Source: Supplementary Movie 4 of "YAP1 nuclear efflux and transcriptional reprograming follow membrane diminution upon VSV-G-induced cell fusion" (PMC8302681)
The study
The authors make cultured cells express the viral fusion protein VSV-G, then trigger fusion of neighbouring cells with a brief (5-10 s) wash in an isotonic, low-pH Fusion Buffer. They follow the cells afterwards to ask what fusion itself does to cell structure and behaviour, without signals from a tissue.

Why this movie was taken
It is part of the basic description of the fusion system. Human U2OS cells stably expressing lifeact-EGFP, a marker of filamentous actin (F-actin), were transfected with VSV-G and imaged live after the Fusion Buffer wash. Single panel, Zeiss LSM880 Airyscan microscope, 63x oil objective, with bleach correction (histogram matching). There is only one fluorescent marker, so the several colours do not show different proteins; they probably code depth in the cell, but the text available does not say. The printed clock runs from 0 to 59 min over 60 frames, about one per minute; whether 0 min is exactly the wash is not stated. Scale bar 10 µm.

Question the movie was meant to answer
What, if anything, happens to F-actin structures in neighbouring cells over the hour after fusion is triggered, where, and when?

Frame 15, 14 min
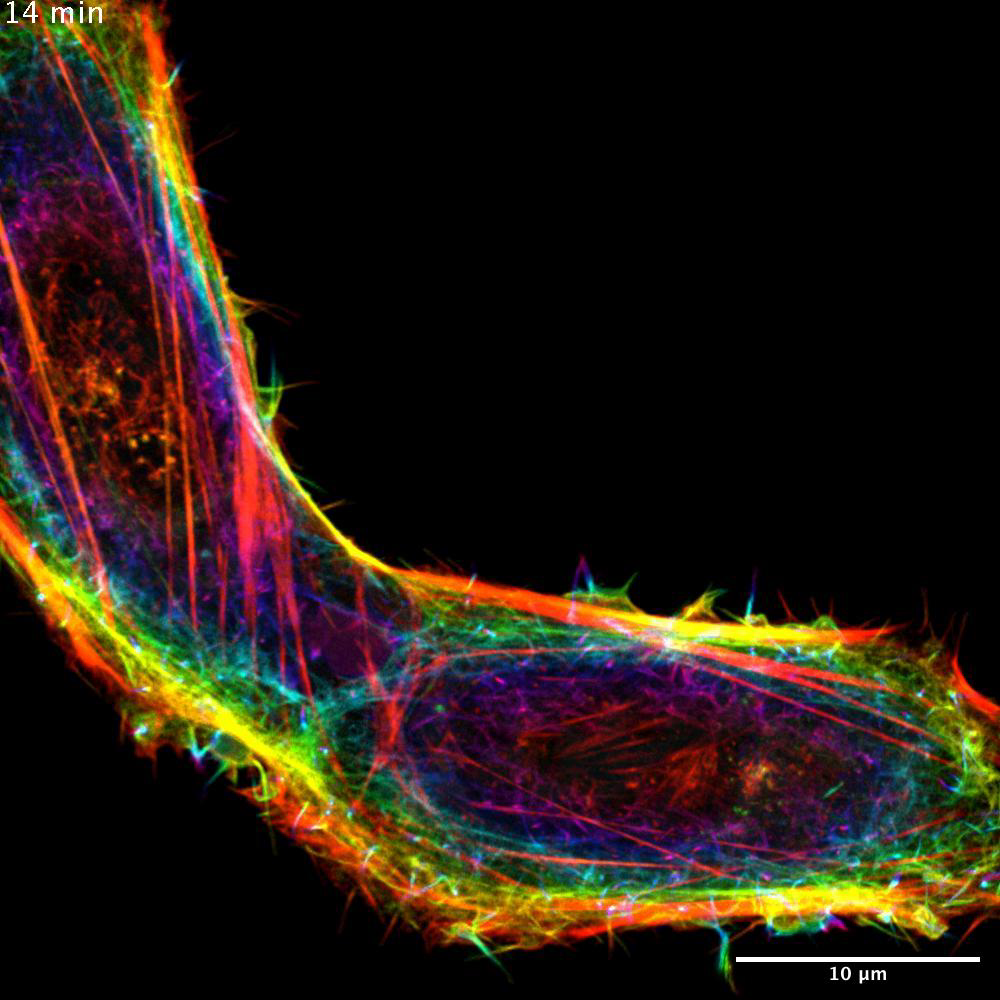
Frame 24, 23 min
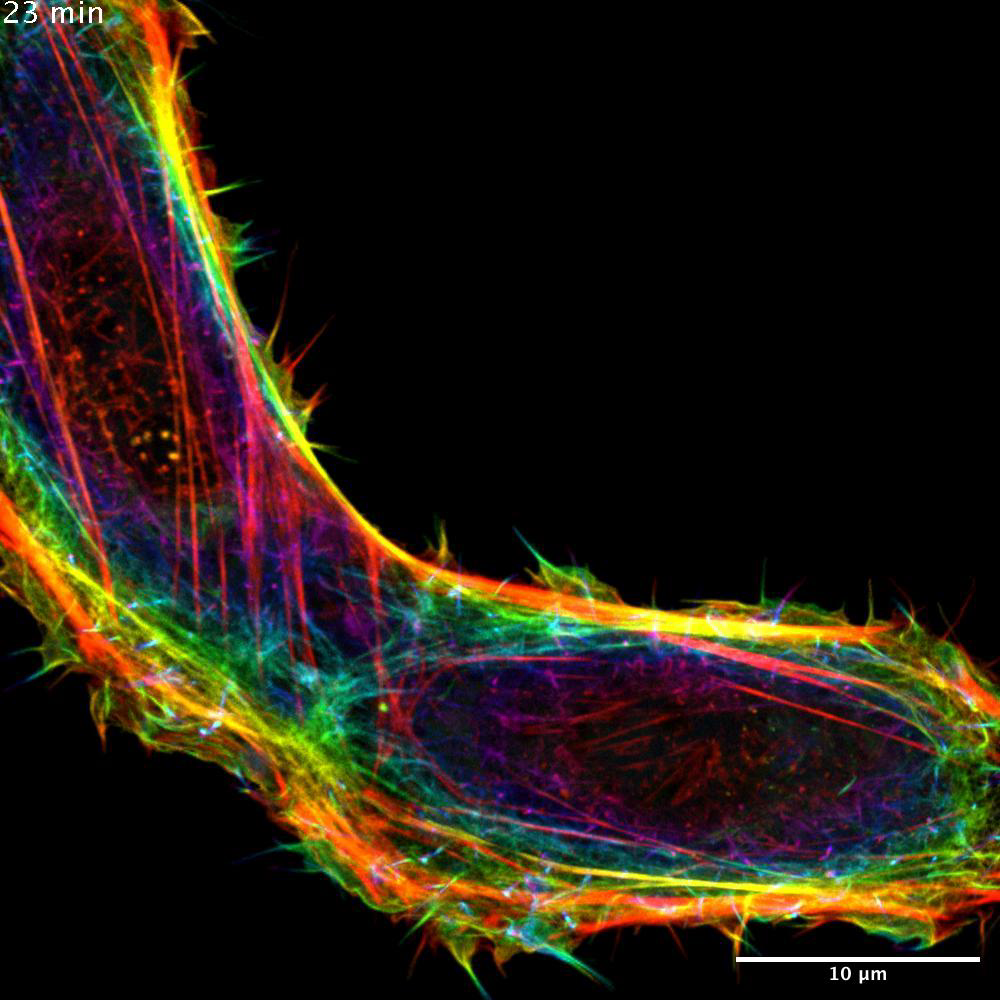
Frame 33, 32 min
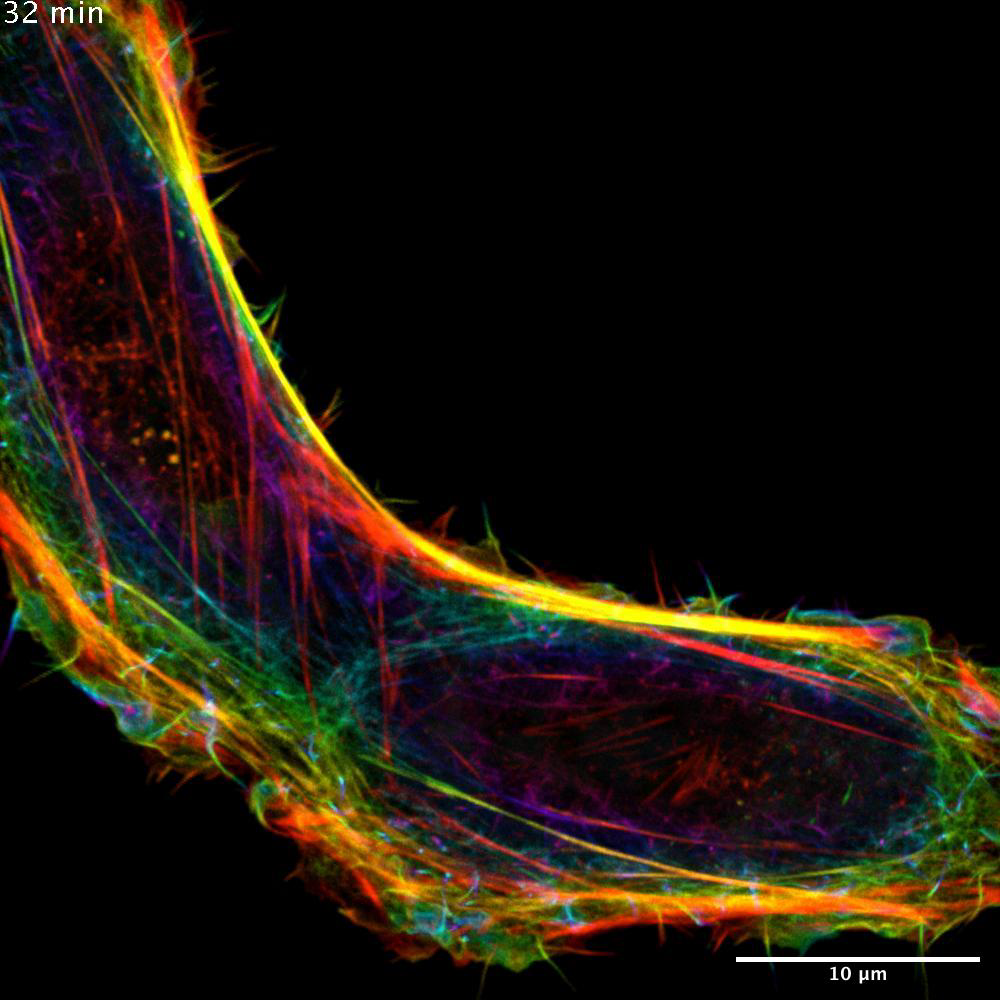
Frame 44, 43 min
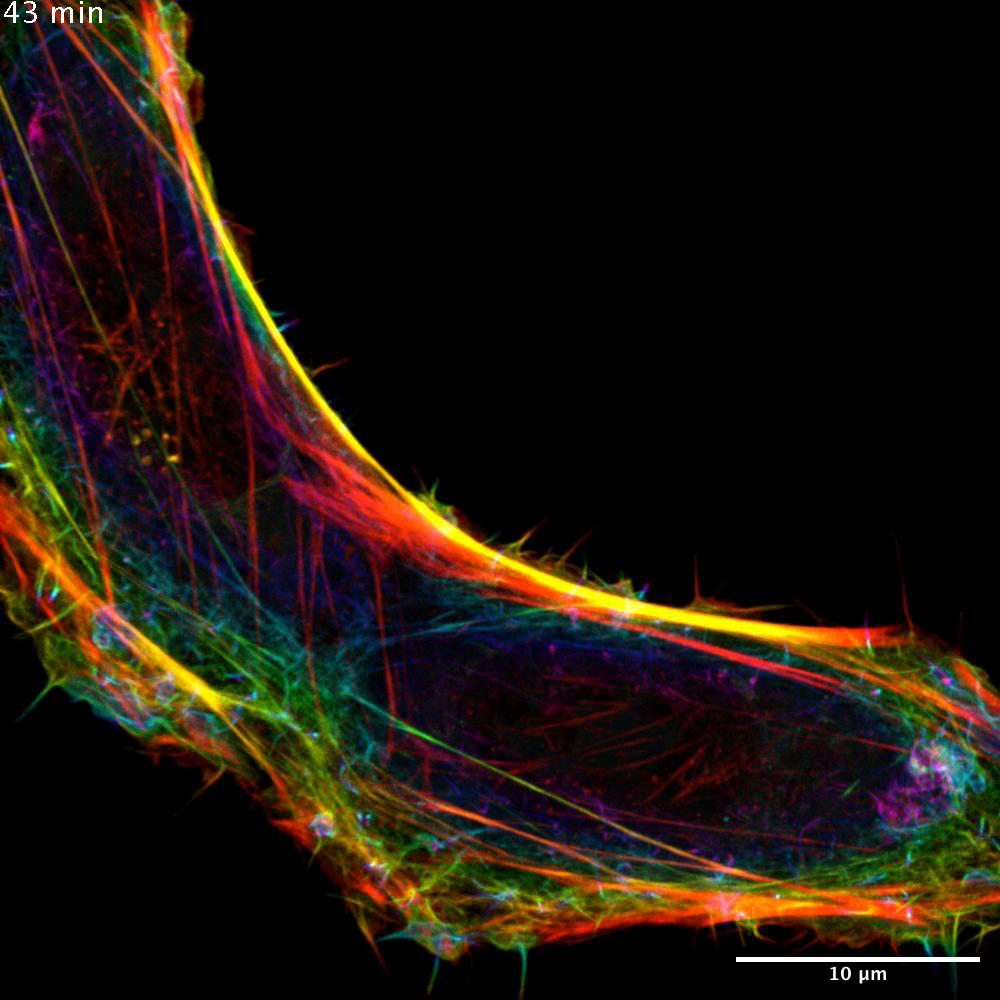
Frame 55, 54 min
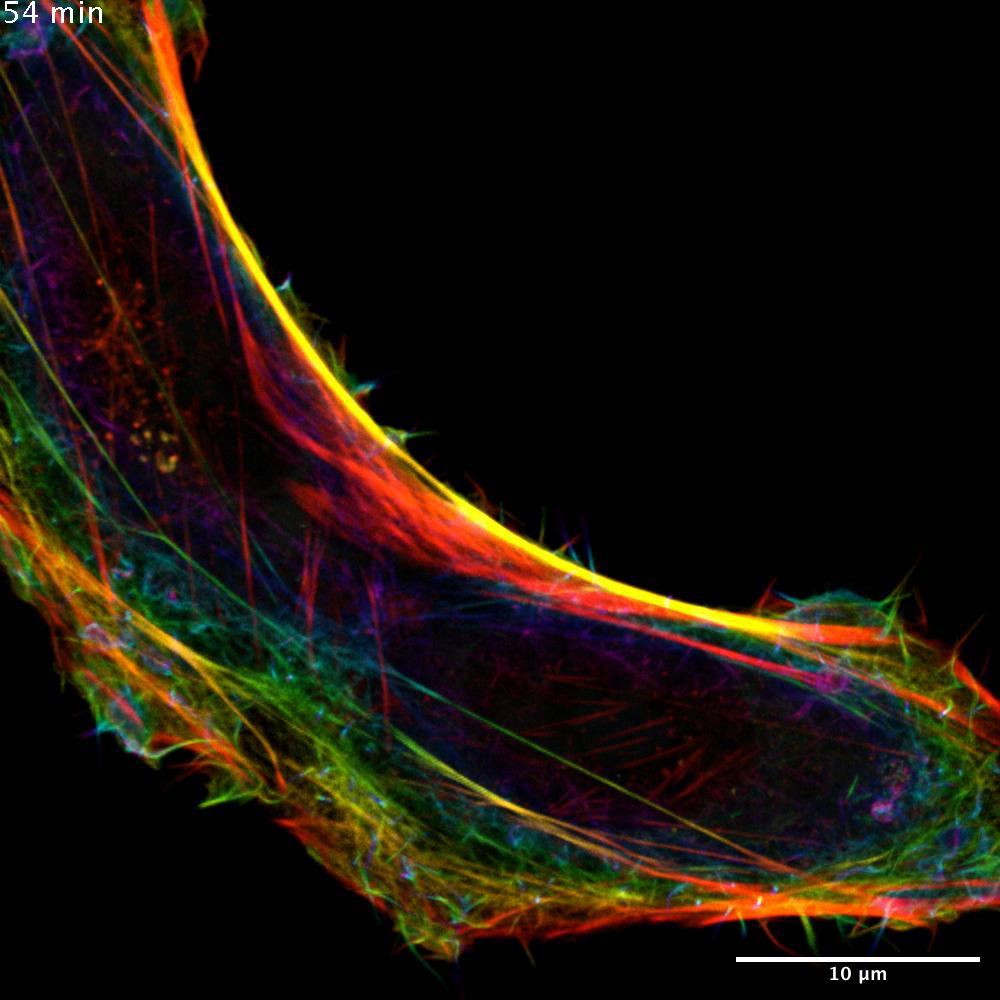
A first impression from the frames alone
A fine network behind the cable travels outward with it while the ventral wedge stays put. Seen: in the kymograph, several fine filament traces behind the edge rise from about 15 to 33 min with nearly the same slope as the cable, and fainter ones continue later. From about 36 min the wedge's inner border is almost flat. The travelling traces and the wedge have different depth-like classes. Inference: two actin layers may be mechanically decoupled. A dorsal or mid-depth layer is carried toward the filling corner, perhaps with the cytoplasm, while a ventral layer is held by adhesions. The notes describe only the wedge staying behind the cable. Caution: an oblique fibre sliding along its own length can also draw a sloping trace.

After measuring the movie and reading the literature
Upper actin outruns lower actin after cell fusion
In the one filmed pair of fusing cells with labelled actin, a meshwork lying higher in the cell moved into the filling corner about one and a half to a few times faster than the actin fibres thought to lie at the cell bottom.

What could not be tested comes first. There is one actin movie and one cell pair, no raw depth stack, no unfused control, and no marker for adhesions, myosin or cytoplasm. Cause is therefore inference. The legend says colour codes Z-position; I take red as basal because straight stress fibres are red.

Within this pair, actin at different depths moves at different speeds. The sloping traces appear at five positions and belong to a branched meshwork that travels in two dimensions. From frame 16 to 40 its lower arc went from (407,682) to (439,646), while a nearby red knot went from (397,717) to (403,696). Across the old contact, mid-depth actin outran red actin in 6 of 6 time windows, for example 4.4 against 1.6 px/min in frames 28-34, with about 41 nm per px. Taking one value per 50-px block to limit overlap, it was faster in 9 of 9 blocks under three settings, by about 1.0-1.1 px/min, and in 8 or 9 of 9 with a stricter colour class.

Several measurements cut the claim down. The red wedge does not stay put: it moves outward at 0.75-2.3 px/min until frame 34, stalls to frame 46, then moves again. Late red speed in the contact depends on the grid, 0.5 in a check but 1.3-2.3 in checks. Early differences are small: 15.0 against 12.6 px over frames 16-26 in a first analysis, a paired excess of only 0.18 px/min in frames 16-22, and in the wedge zone mid actin was then slower. The network lags the cable in frames 34-40. Beside the right nucleus and at top left the excess has the same sign but is weaker, 0.23 and 0.37 px/min with intervals reaching zero, so it may be partly cell-wide.

The best reading is shear between layers, not full decoupling. Corner tension pulling upper actin over adhesion-held basal actin fits, but cytoplasmic mixing, nuclear clustering and filament turnover remain open, and a Z shift cannot be wholly excluded.

The source paper says only that actin structures correlate with membrane remodelling, and Supplementary Fig. 2 shows grey stills. The nearest opened paper reports moving dorsal cables over immobile ventral fibres at wound edges; another describes flow toward concave edges. What remains new is one example after cell fusion, directed into the closing corner.

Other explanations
For whether the motion is real: (a) oblique fibres crossing a line, about 10%: some traces (long green fibre), but branched nodes and patches with two-directional texture move in 2D. (b) Z shift or colour reassignment, about 20%: lateral drift is excluded by near-static reference fibres, and a stricter colour class gives the same sign, but without raw stacks depth and intensity cannot be fully separated; a check shows a one-frame brightness jump at frame 19.
For the cause, given real shear: (c) upper cortex carried by cytoplasmic mixing or nuclear clustering, about 30%: the right-hand band moves left and inward and the paper reports nuclei converging within 60 min. (d) Turnover, with new filaments assembling further out, about 15%: needs photoactivation or speckles. (e) Ordinary concave-edge cable advance not caused by fusion, compatible with any of these: no unfused actin control.

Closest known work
Nearest: PMC9120458 (opened): in wound-edge fibroblasts dorsal actin cables move with retrograde flow while ventral stress fibres tied to adhesions are immobile. Same: upper actin moves over slower basal actin. Differs: no fusion, flow away from the edge, basal fibres immobile. Left as new: the same kind of shear directed into the corner between two fused cells, with basal actin moving first and then stalling.
PMC10482382 (opened): model and MDCK images of anterograde flow toward concave edges that builds a contractile cable; no fusion or depth comparison. It cites Chen 2019, which could not be opened.
PMC4714978 (opened): U2OS arcs flow and fuse into ventral stress fibres in single cells.
PMC8043254 (opened, but no passage matched; only its abstract opening was read): dorsal cables driven away from the leading edge.
Searches on fusion and actin showed no depth-resolved case after fusion; search covers titles and abstracts of open papers only.

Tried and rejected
Full-field PIV gave no output (not used). Ten-frame chained tracking was too sparse late, replaced by six-frame windows and repeated with two patch sizes, two correlation thresholds and a stricter class. Rejected: single-line kymograph illusion as the whole explanation; lateral stage drift; 'wedge stays put throughout'; 'network keeps the cable's speed'; corner-specific effect (not established); upper-node track (failed forward-backward check).

